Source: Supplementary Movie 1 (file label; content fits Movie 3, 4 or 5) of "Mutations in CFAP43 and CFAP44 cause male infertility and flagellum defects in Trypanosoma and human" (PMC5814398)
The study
The authors examine two flagellum-associated WD-repeat proteins, CFAP43 and CFAP44, in infertile men, knockout mice and the flagellated parasite Trypanosoma brucei. In T. brucei they reduce either protein by tetracycline-inducible RNA interference.

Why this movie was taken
It belongs to a set recording flagellar beating in live cells. The label on the file corresponds to mouse sperm (Cfap44 knockout), but the size and shape of the cells fit bloodstream-form T. brucei, the form that lives in mammalian blood. Which of three T. brucei movies this is remains unsure: parental (wild-type) cells, CFAP43 RNAi-induced cells or CFAP44 RNAi-induced cells. Single greyscale panel of transmitted light, apparently phase contrast (not stated), with no fluorescent marker. 100 frames; frame interval and time after induction are not given. Scale bar 10 µm.

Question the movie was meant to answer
How do the flagella beat and the cells move, and what shapes do the cells have, in this T. brucei population?

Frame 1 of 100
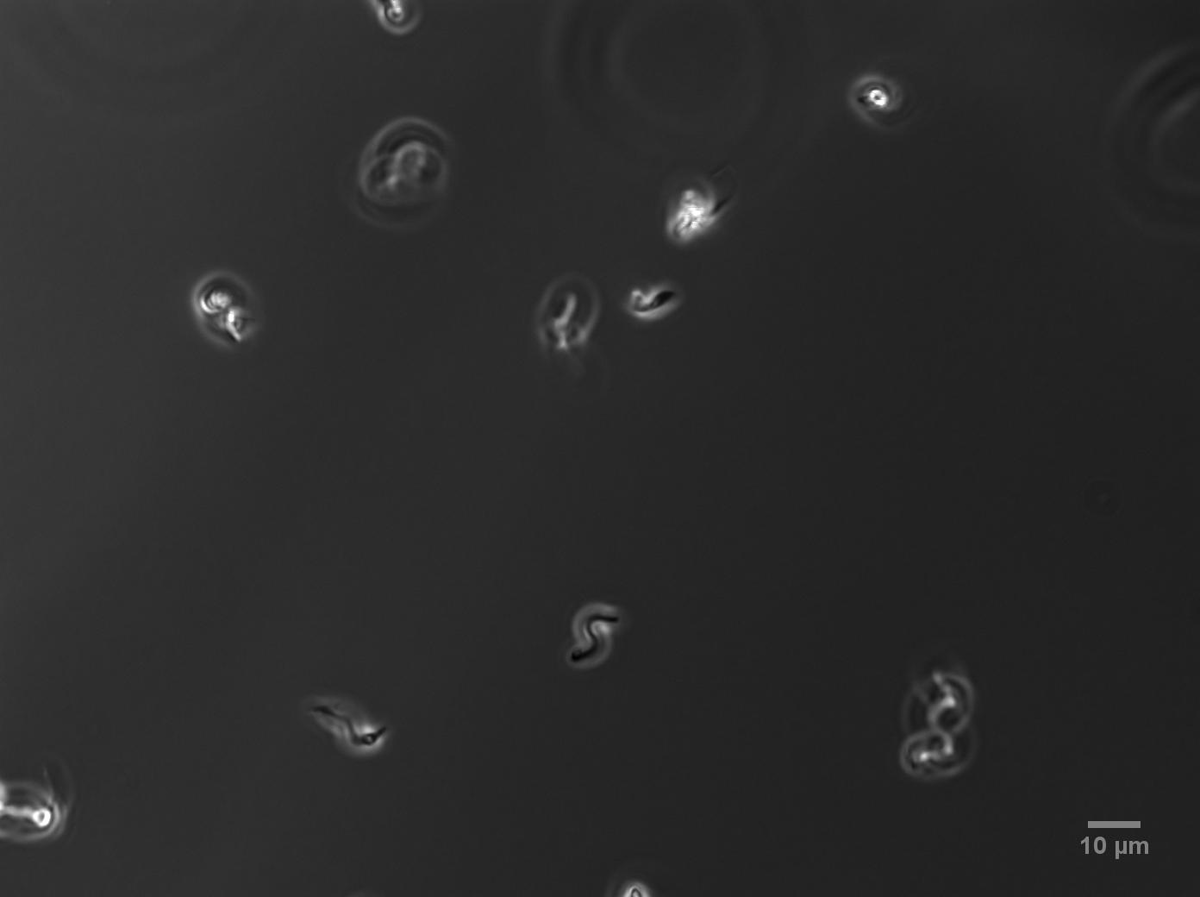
These are probably bloodstream-form Trypanosoma brucei, each normally driven by one flagellum that leaves a pocket near the posterior end and runs forward attached along the cell body. Inside it, dyneins slide the microtubule doublets of the 9+2 axoneme, with the paraflagellar rod alongside. Waves normally start at the flagellar tip and travel toward the base, bending the whole cell and pulling it flagellum-first; reversed waves help it reorient. In the ciliate Tetrahymena, CFAP43 and CFAP44 sit beside the two-headed inner-arm dynein and shape the beat, probably as part of its tether (PMC6208767), so their loss might disturb bending. In bloodstream trypanosomes, flagellar defects often also block cell separation, leaving multiflagellate masses (PMC1579245). The movie can test both beating and shape.

At this moment most cells look separate. Two slender cells, roughly 15–20 µm long, keep the usual elongated body, one bent into an S and the other wavy, as flagellum-driven bends would produce. Above the short, curved cell in the close-up, a compact mass carries thin projections, probably flagella; it could be an undivided cell or several cells stuck together. Other rounded or paired profiles may partly reflect defocus or cells seen end-on. In the study's two companion trypanosome movies, at the same scale, nearly every object is a large multiflagellate mass, so this mostly slender population is probably the parental one. A single frame cannot reveal beating.

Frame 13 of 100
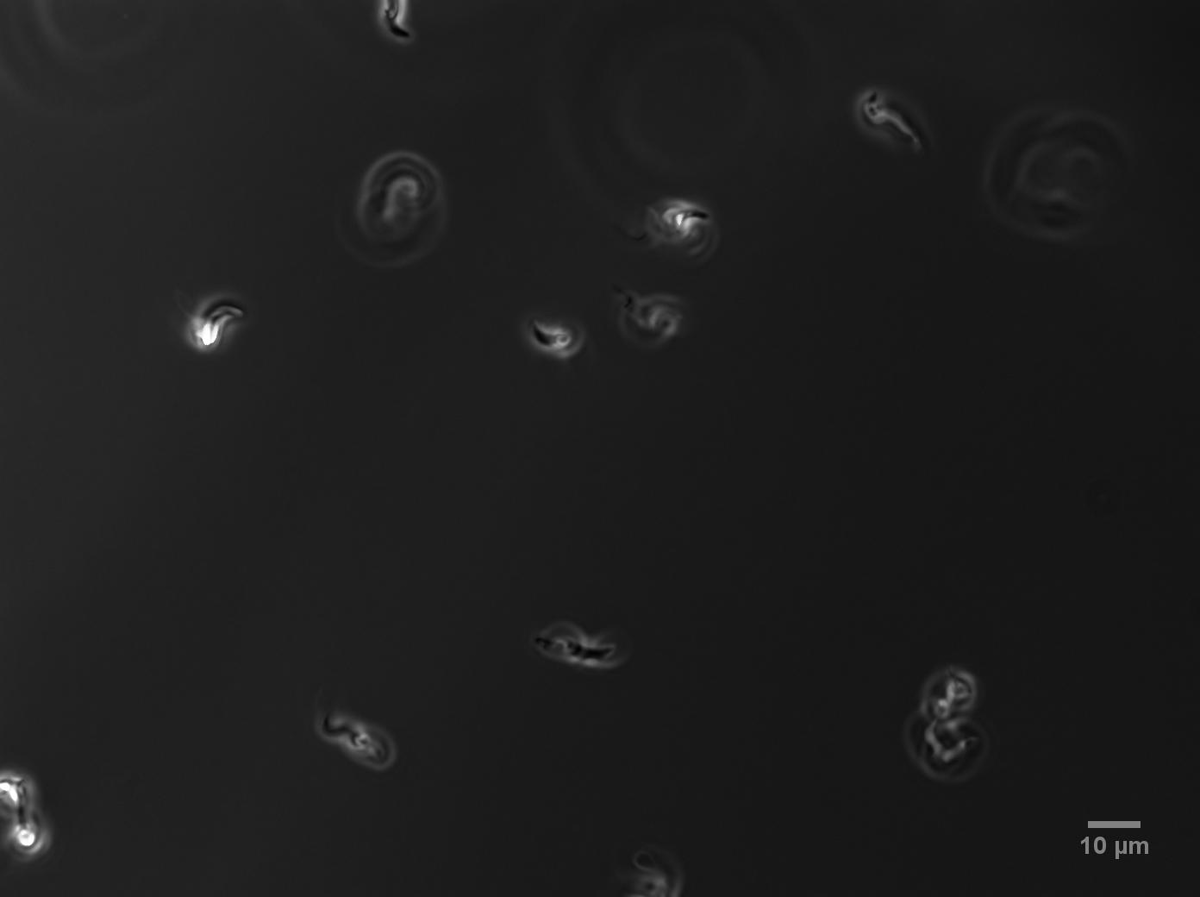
The flagella are beating actively: nearly every cell takes a new shape from one moment to the next, so dynein-driven sliding is still being converted into bends. The S-shaped cell straightens, hooks and stretches out again, and its wavy neighbour passes through similar bends, yet each moves only about 3 µm, well under a body length. Their bending and turning therefore yield little net travel here. Frequent wave reversal or tumbling could explain this, as could impaired coordination; too few beat phases are resolved to tell wave direction.

One far-out-of-focus cell shifts by roughly 25 µm, by swimming or by local flow at its depth. The rounded cell at the upper right unfolds into a slender, bent one, confirming that some round profiles were elongated cells seen end-on. The compact mass keeps reshaping around moving projections, and the paired bodies at the lower right flex without separating. Incomplete division or adhesion could hold them together. Motility alone does not identify the strain.

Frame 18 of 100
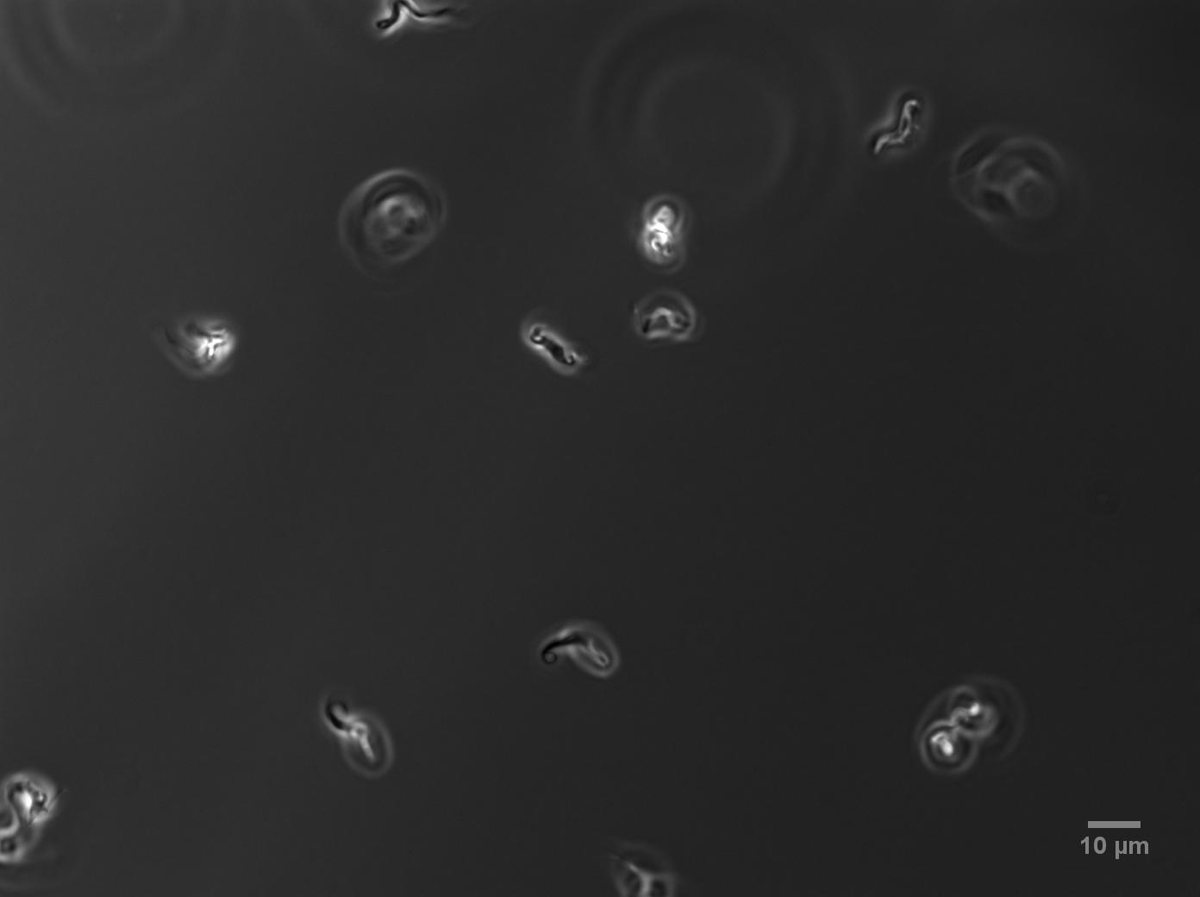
The flagella keep bending and turning the cells in place, so the beat is vigorous but mostly not propulsive over this stretch. The slender cell at the upper right swings through a near end-on profile into a new orientation, yet its body shifts only about 2 µm. The formerly S-shaped cell passes through arcs and kinks and ends with one thin end curled into a tight hook. That end is probably the anterior flagellar tip, where bends normally start. Dyneins can therefore still produce strong curvature; what remains uncertain is whether successive bends travel in a consistent direction.

The defocused cell on the right is the exception: it moves about 9 µm steadily while another defocused cell nearby barely shifts. This makes swimming somewhat more likely than shared flow, though their depths may differ. The compact mass draws in its projections and becomes two-lobed, and the lower-right pair twists without parting, so their flagella pull without separating the bodies. Undivided daughters or adhering cells would both fit.

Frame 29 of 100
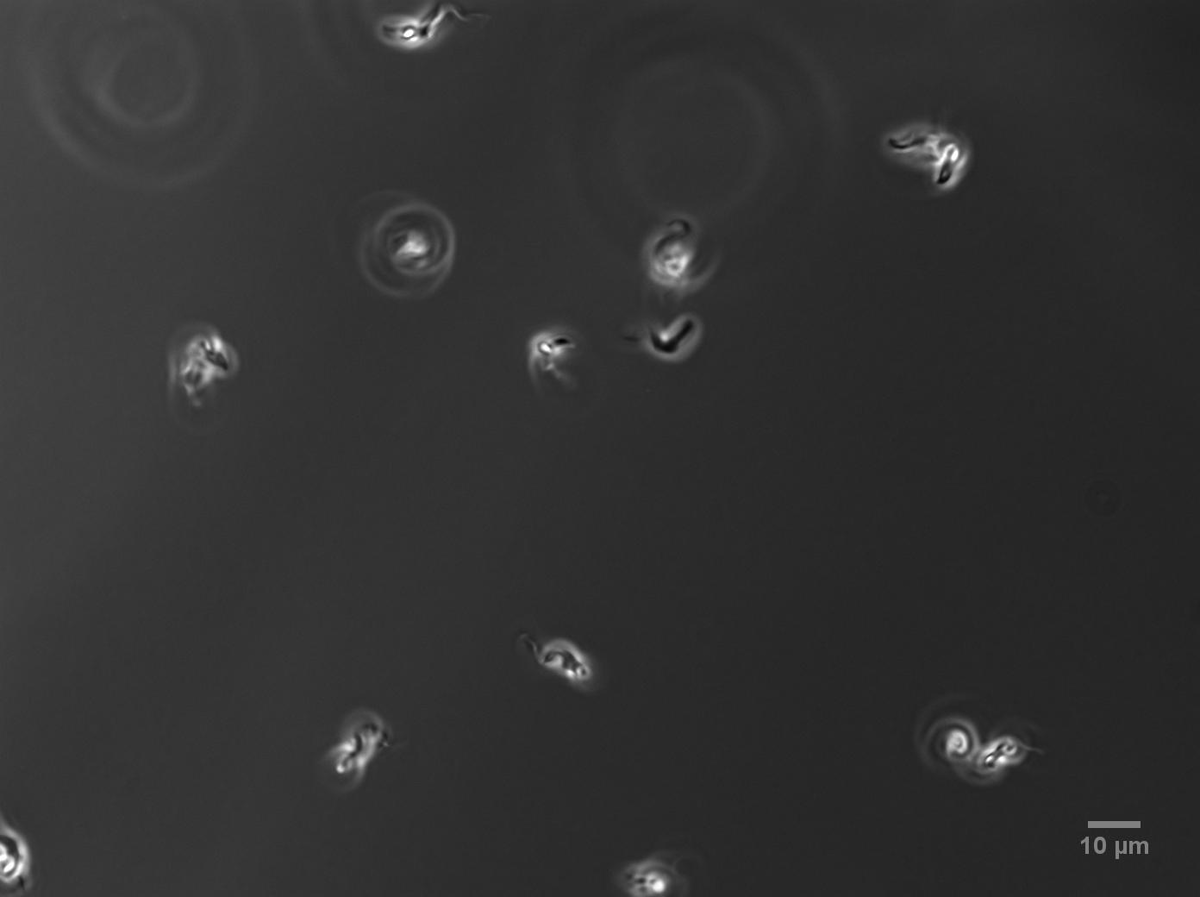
The defocused cell on the right is swimming: it travels about 12 µm toward the slender upper-right cell while rising or sinking into focus, and reaches it within the first few frames, while that cell barely moves. Shared flow would hardly do this, so at least one flagellum produces real propulsion. Once they meet, the two bodies bend and pivot against each other but stay together or overlapped to the end of the interval. Some clusters here could therefore form by collision, perhaps with flagella tangling or surfaces sticking, so paired profiles alone cannot be taken as failed division.

The other cells still bend without much travel, shifting roughly 0–4 µm. The formerly S-shaped cell hooks, becomes wavy, straightens, then extends a thin filament from the end that had curled, supporting its identification as the flagellar tip. The compact mass spreads into about three mobile arms before rounding up again, and the lower-right pair stays joined, so their origin remains unresolved.

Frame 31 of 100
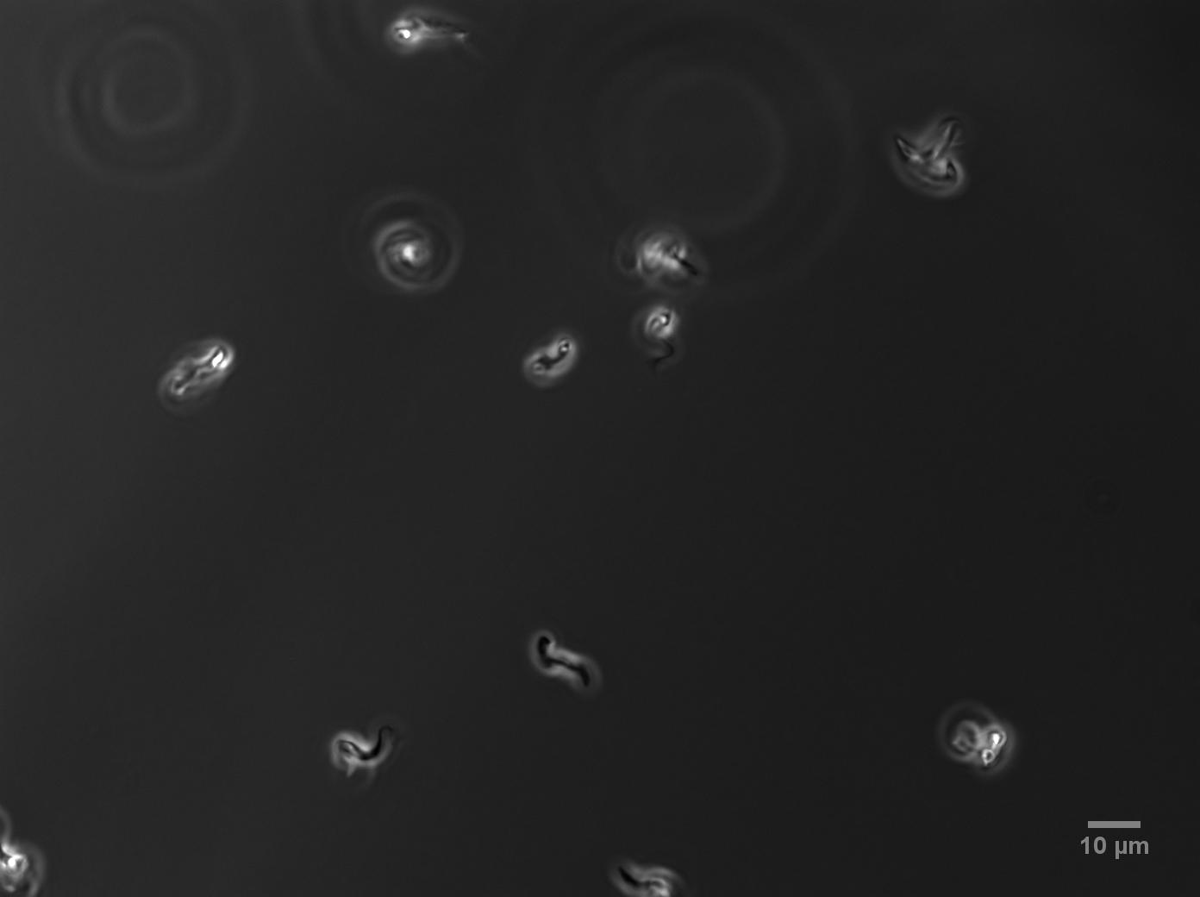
The flagella go on bending and reorienting the cells faster than they transport them. In the short, curved cell below the compact mass, the thin end, probably the anterior flagellar tip, swings through roughly a quarter turn over two frames and ends with a small wave in it, while the body tips partly end-on and shifts only about 4 µm. The formerly S-shaped cell goes from extended tip to arc to S again almost on the spot. Each frame catches a quite different bend, so sampling is still too coarse to show wave direction.

The two cells that met at the upper right stay together, splaying into several arms as they flex, so this contact outlasts several bends; tangling or adhesion is possible. The lower-right pair pivots until its bodies overlap. At the far left, a many-armed profile becomes one elongated outline, so arm number in a single frame is a poor guide to how many cells or flagella are present. None of this identifies the strain.

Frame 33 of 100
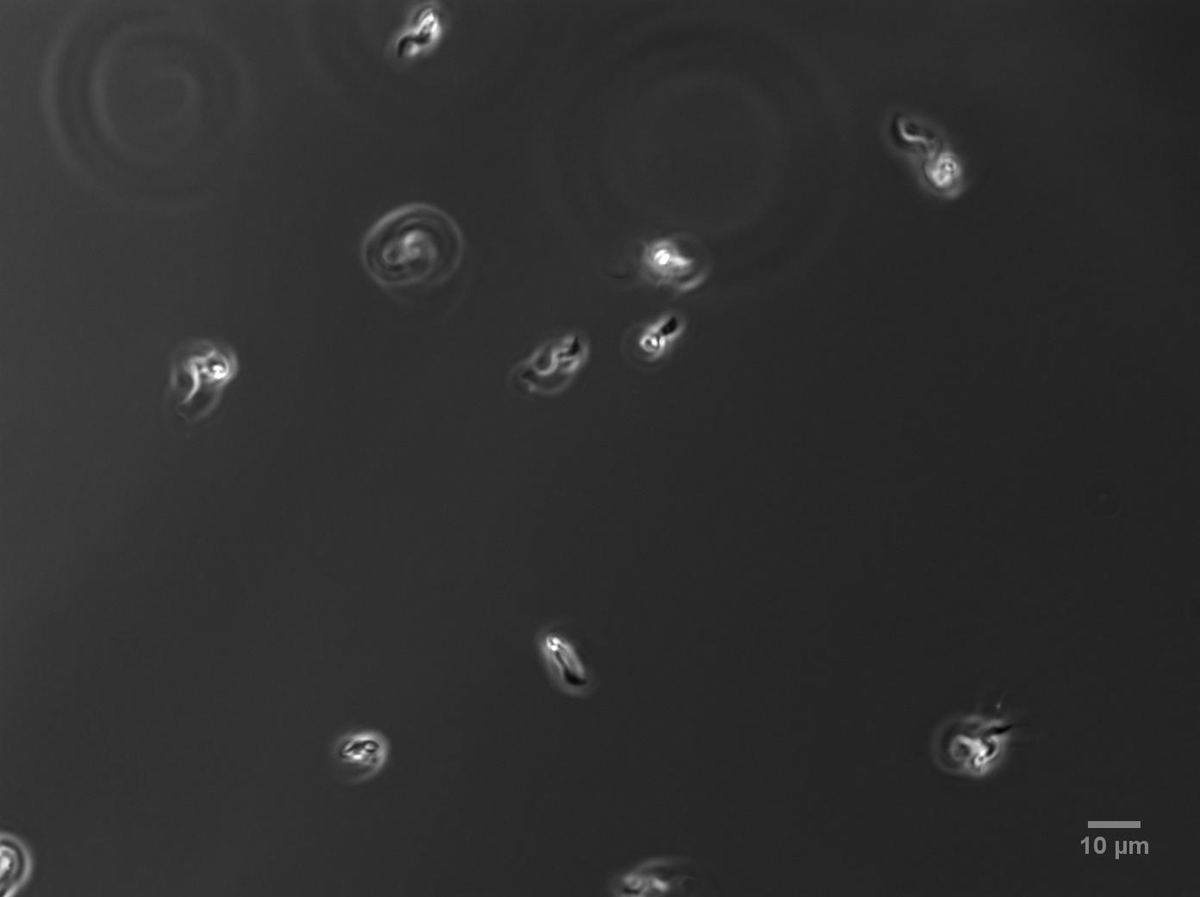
The flagella still bend the bodies deeply, but over these two frames the cells stay essentially in place. The wavy cell near the bottom curls its body into a coil while a thin end, probably the anterior flagellum, sticks out about 10 µm, then folds into a compact oval. The formerly S-shaped cell hooks, then straightens, shifting only a micrometre or so. A strongly curved body beside a nearly straight tip shows that bending differs along the cell, as expected of a travelling wave, but these few snapshots cannot show the wave's direction or a defect in it.

The cells that met at the upper right go from several arms to two lobes, one wavy and one rounded, still in contact. This fits two cells held together rather than one multiflagellate cell. The lower-right pair spreads side by side, then overlaps again with fine projections splayed, probably flagellar ends. Its joint withstands this pulling, but whether it is incomplete division or adhesion remains open.

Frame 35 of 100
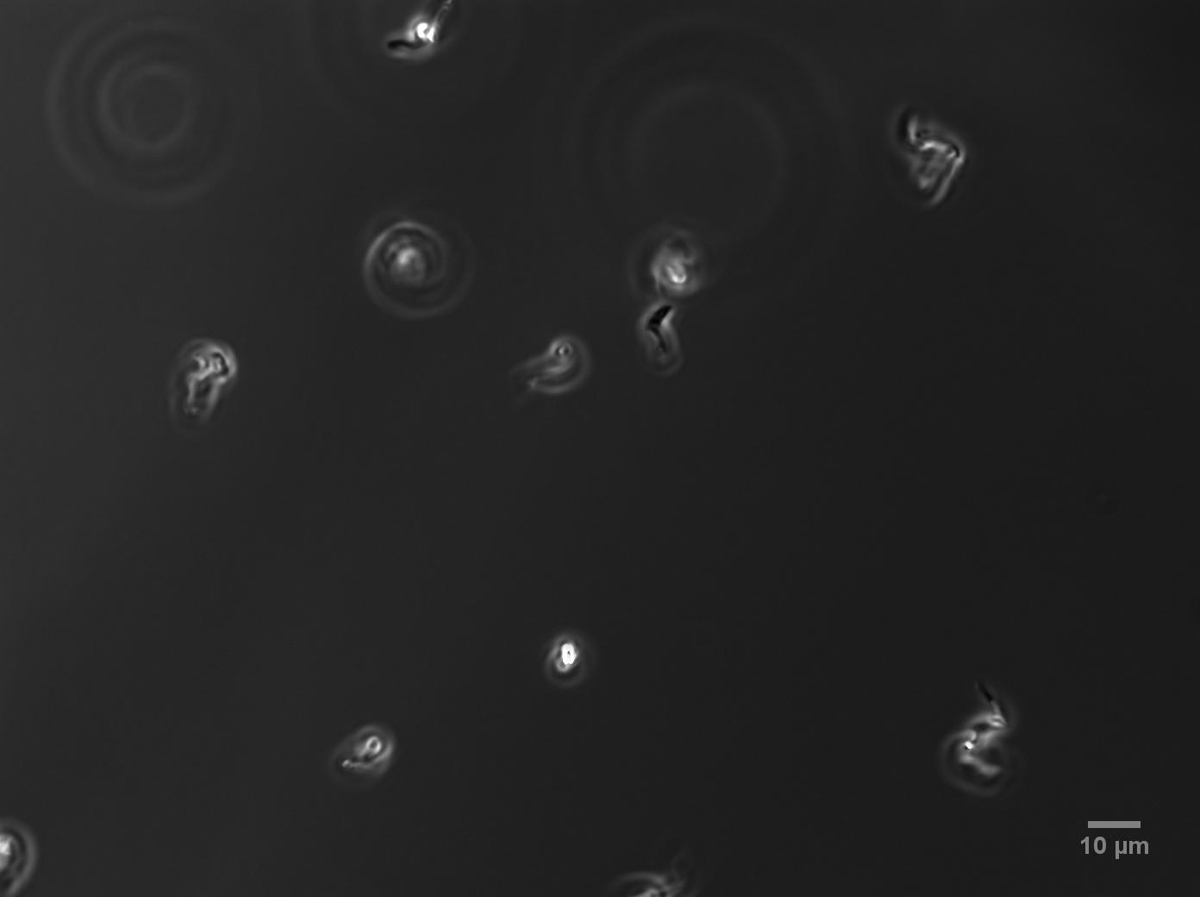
Bending has a strong out-of-plane component here, so the flagella roll and tip the cells in three dimensions while leaving them almost in place. The formerly S-shaped cell goes from an elongated profile to a compact, probably end-on one, shifting only about a micrometre. The wavy cell near the bottom loops its body, extends a thin end, then folds back. Known trypanosomes have a corset of microtubules under the membrane, stiff but elastic; it probably lets the body follow the attached flagellum into tight bends and recover.

The short, curved cell pivots and opens into a chevron, bringing one end almost against the compact mass. They may be touching, but a lasting attachment is not shown. The two cells that met earlier fold together, then splay into several arms, still in contact. The lower-right pair bunches up, then stretches to about 20 µm with a thin projection, probably a flagellar tip, without parting. Wave direction remains unresolved.

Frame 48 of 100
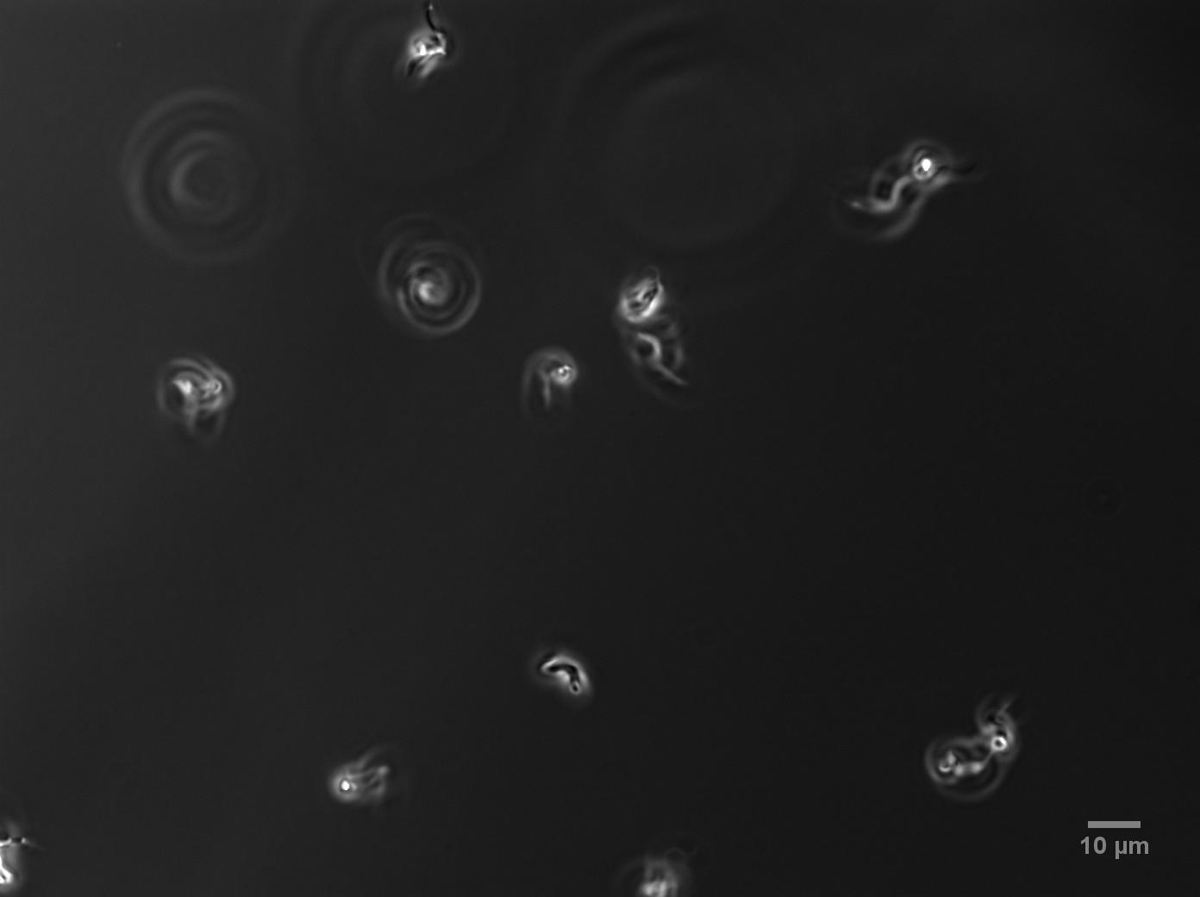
Most flagella still spend their beat on bending and rolling rather than travel. The formerly S-shaped cell opens from its compact profile through folded and tipped shapes into an arc, confirming that the compact form was orientation, yet it moves only about 3 µm. Several cells shift a few micrometres the same way, so part of this is probably slow common flow. The wavy cell near the bottom moves steadily by about 6 µm while looping and straightening, barely above that drift. The out-of-focus cell at the upper left goes further, about 16 µm, while coming closer to focus; it is probably swimming, although flow may vary with depth.

The short, curved cell stays beside the compact mass as both shift, making attachment more plausible, but a gap sometimes appears. The upper-right pair opens into a rounded body and a long wavy one, still touching. The lower-right pair opens, bunches for several frames, then opens again without parting: a joint flexible enough to fold, whether adhesion or incomplete division.

